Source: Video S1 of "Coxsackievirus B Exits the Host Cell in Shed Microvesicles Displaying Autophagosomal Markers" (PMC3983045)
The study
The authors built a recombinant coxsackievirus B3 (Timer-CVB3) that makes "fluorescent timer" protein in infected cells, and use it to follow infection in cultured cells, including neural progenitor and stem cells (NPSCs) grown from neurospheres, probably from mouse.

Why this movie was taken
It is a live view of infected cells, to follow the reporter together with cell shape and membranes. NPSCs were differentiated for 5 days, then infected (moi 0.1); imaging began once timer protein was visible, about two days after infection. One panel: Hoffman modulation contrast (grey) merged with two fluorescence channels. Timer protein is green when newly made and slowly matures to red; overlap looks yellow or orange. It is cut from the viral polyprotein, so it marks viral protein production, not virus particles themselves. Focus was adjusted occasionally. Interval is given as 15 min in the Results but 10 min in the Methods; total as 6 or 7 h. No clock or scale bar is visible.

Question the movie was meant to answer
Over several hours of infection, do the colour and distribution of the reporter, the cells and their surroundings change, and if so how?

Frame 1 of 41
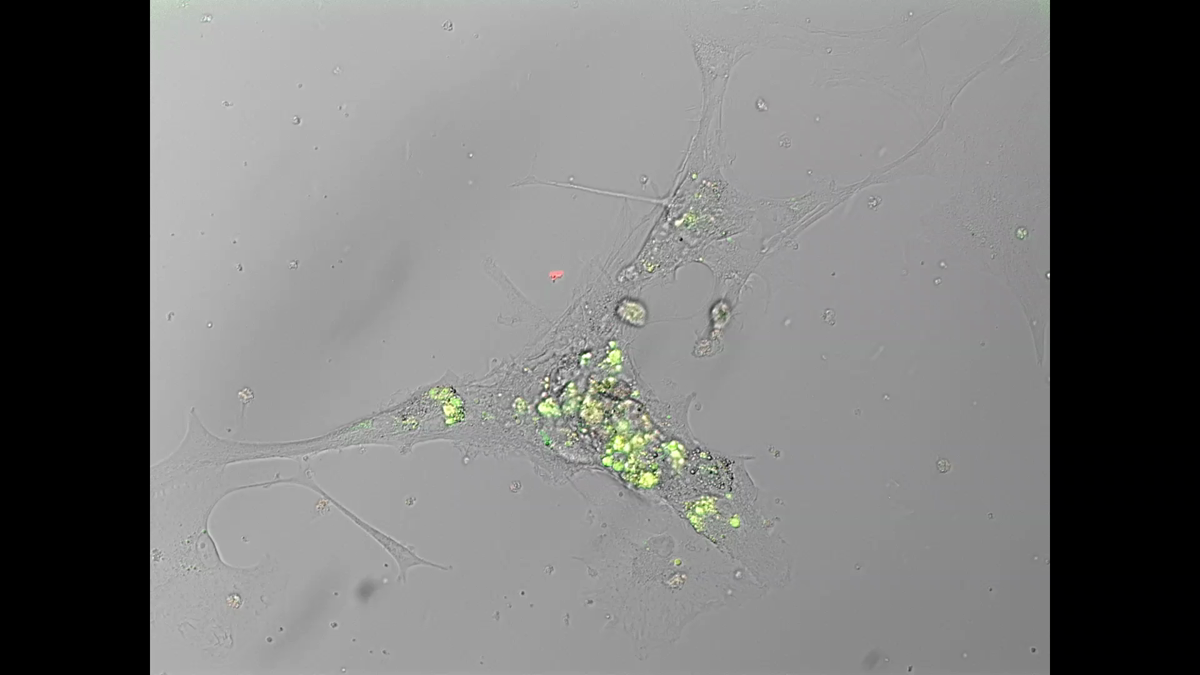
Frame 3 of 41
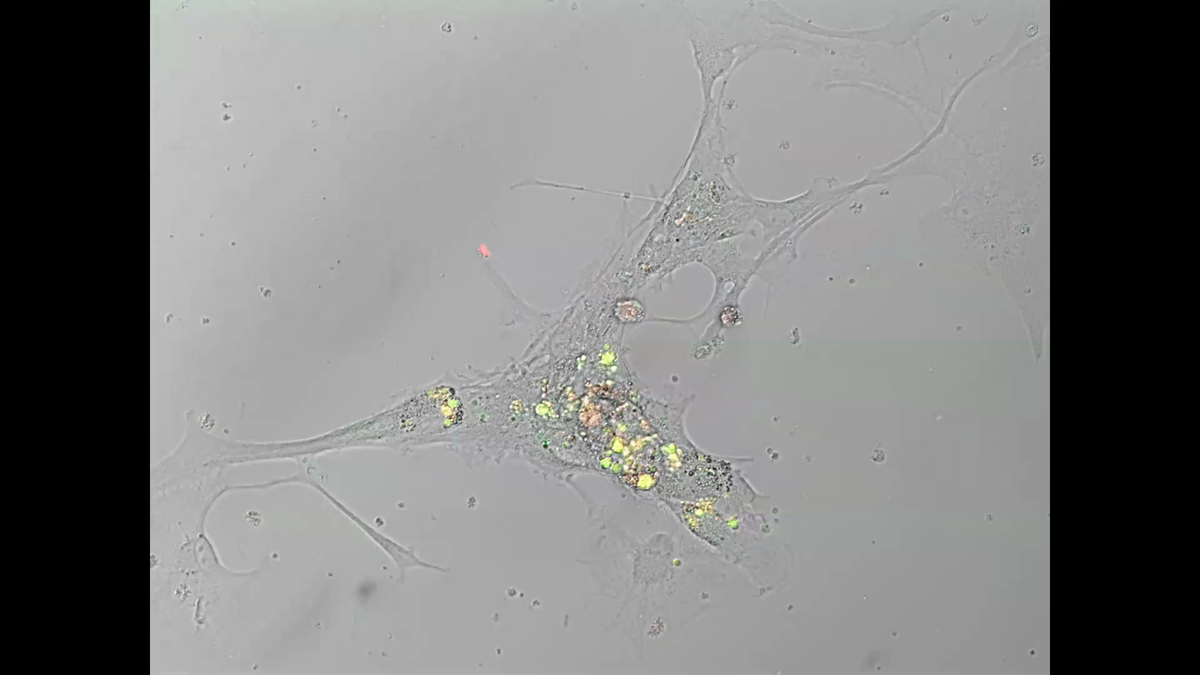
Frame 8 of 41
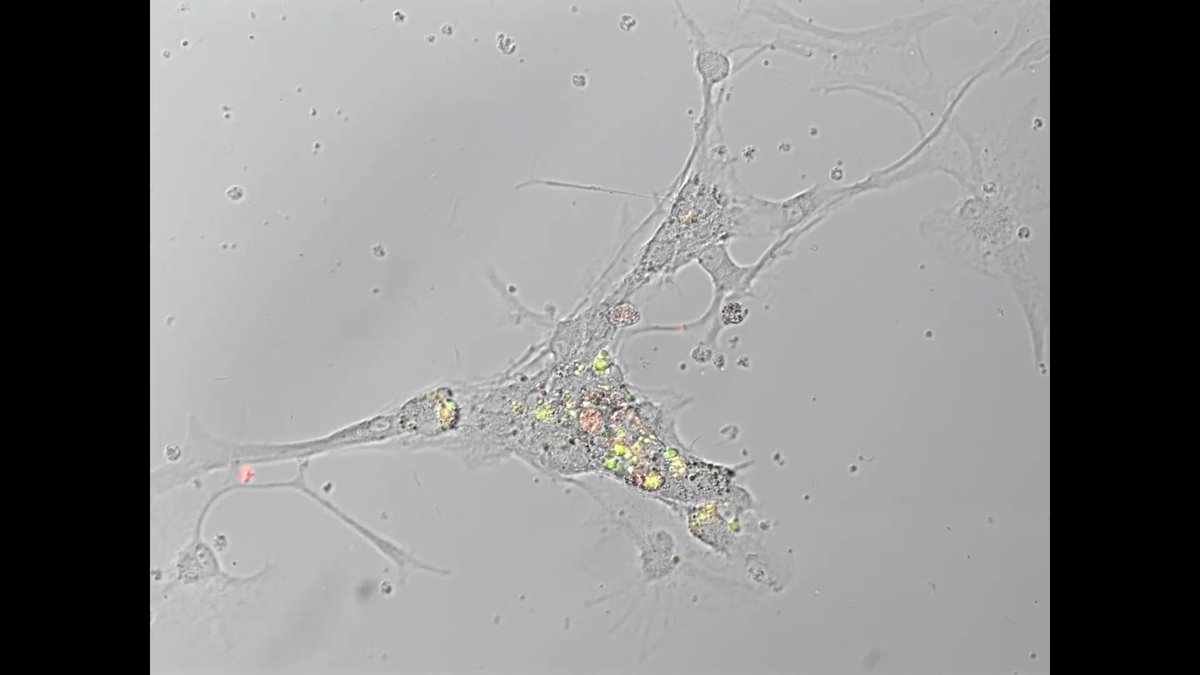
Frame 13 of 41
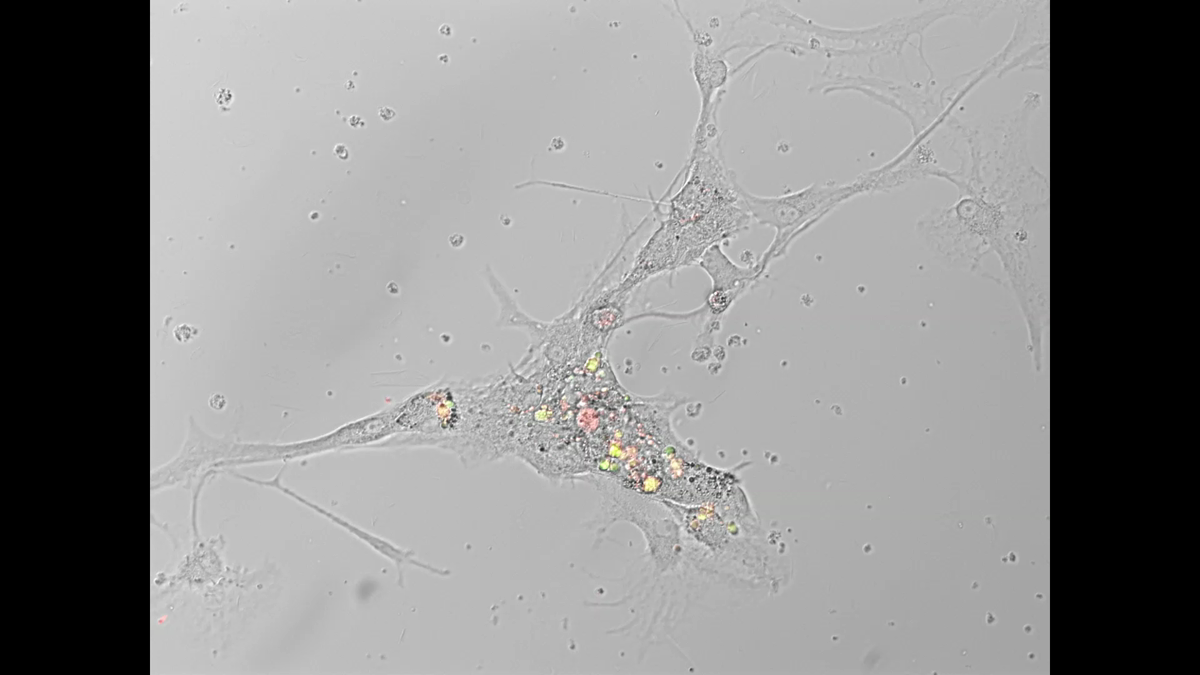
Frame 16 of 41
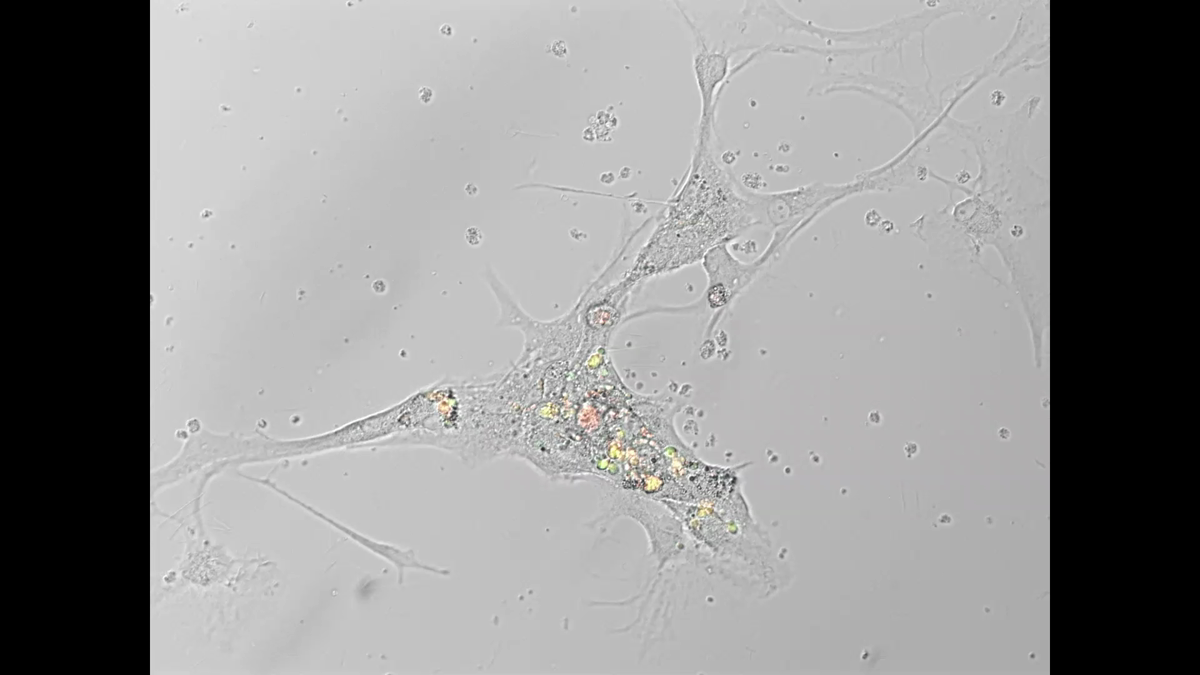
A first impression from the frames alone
A labelled and an unlabelled body on opposite sides of the network move in similar steps at the same time. Seen: over frames 1-7 both bodies travel toward the lower left. In the contact sheets their steps are similar from frame to frame: small and slightly upward first, then mainly sideways, then a downward turn after frame 3, when the labelled one steps further. Later labelled bodies (frames 25-28 and 34-37) run in much the same direction. The attached cells shift far less. Inference: most of this movement is shared flow or tilt in the dish, not cell-driven transport or seeking. It strengthens the drift reading in the notes with an internal control, and any claim that bodies leave or reach a cell needs this drift subtracted.

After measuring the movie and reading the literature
Loose bodies drift together past infected cells
In one movie of virus-infected neural cells, one red-labelled body and all eight unlabelled bodies that could be followed moved toward the lower left in partly matching steps while the attached cells stayed almost still, which points to shared passive drift rather than travel driven by cells.

Tests first that could not be done: beads, body height, dish tilt and frame times are missing, and S2-S4 appear to be crops of the same run. The cause of the drift is therefore inferred, and there is no independent repeat.

The question is whether bodies around infected neural cells drift together or are moved by cells. The first reader compared a red body on the left with an unlabelled granular body on the right. Both are easy to find and travel to the lower left. Over seven intervals their directions agree with cosines of 0.82-1.00, and their step changes correlate at 0.76 (p=0.0012). Seven further unlabelled bodies give nine of nine tracks with net lower-left travel and shared timing (42 steps, p=0.0002). These tracks were picked by eye, so the p values are optimistic, but a pooled measure without tracks shows the same bias in six of six blocks. Attached structures move only 0-2.2 px per frame.

The match is not perfect. Sideways correlation is only 0.34. The red body travels 1.7 times as far as its partner, with one 105 px step against 45. The early upward turn is shared by three of four bodies, then by two of four. Per-interval voting works in five of the first seven intervals but twelve of forty overall, so similar drift of individual late red bodies is not established.

Shared passive transport is the best explanation for these nine bodies; flow is favoured over rolling on a tilt because steepness changes together, but tilt is not excluded. Only one labelled body was tracked, so labelled bodies as a class are untested. Drift alone does not explain stopping: two of eight unlabelled bodies lodge at cell edges and the red one pauses beside a cell. Adhesion was not measured.

For the source paper this is a caution. Fig 7E presents bodies beside the cluster as shed between 48 and 53 h. Two bodies were traced as arrivals: the pink-arrow red body, fixed from frame 22 and upstream in frames 20-21, and one that entered the bay from open medium, not followed to 53 h. What share of the rest arrived is unknown, and local shedding is not excluded. A suspicion that the Fig 8 'egress' is a body sliding to the crop edge failed to get registration support. No drift is mentioned in the passages read; only Figs 7 and 8 were opened.

Convective carriage in culture is known from comet-shaped adenovirus foci (PMC7449217). What is left is a small internal control in one movie: real, but ordinary in kind.

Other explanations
1) Stage or registration drift: excluded as main cause; attached structures move 0-2.2 px per frame.
2) Rolling on a tilted dish: explains the persistent direction but not the changes in steepness; not excluded. About 0.3 as the main cause.
3) Cell-driven transport or seeking by labelled bodies: only one labelled body could be tracked, so labelled bodies as a class are untested. For it: the residual at frames 3-4 and the pause at frames 9-10. Against: 8 of 8 unlabelled bodies go the same way and the body passes a process. About 0.05 as the main cause for this body.
4) Coincidence or mislinking: against, p=0.0012 and 0.0002 (both optimistic because of hand choice) and the tracking-free bias of a check. About 0.03 for frames 1-8. Later links (frames 25-28, 34-37) are ambiguous, so that part of the first reader's statement is not established track by track.
5) Unequal intervals or focus pauses: can scale steps together but cannot turn them; possible modifier.

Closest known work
Nearest opened: PMC7449217 (by keyword). Same: convection in culture medium carries infection products in one direction; comet-shaped adenovirus foci can be aligned by tilting the plate. Differs: inferred from plaque shape over days, not from visible bodies in one field.
PMC3983045 (opened, source): same movie; reports shedding and stationary attachment, no common drift in passages read.
PMC12841461 and PMC7224179: abstract openings only, not opened; vesicle release of enteroviruses.
Left as new: only the tracked internal control within this one movie (1 labelled, 8 unlabelled bodies), and the caution it gives for Fig 7E. Searches were few and often off topic, so absence in print is weakly tested.

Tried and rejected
Per-interval voting: 5 of first 7 intervals, 12 of 40 overall, with several late peaks at the search edge; does not support late per-interval drift estimates. Red-to-phase offset as a velocity gauge: 0.6-5 px and not along the drift, so no support. Upstream versus downstream counts: bay blob counts 2-6 with no steady rise; thresholds confounded by cell edges and focus, so no accumulation ratio claimed. S2 registration: peak correlation 0.07, frame mapping inconsistent. Linking late red bodies: ambiguous.

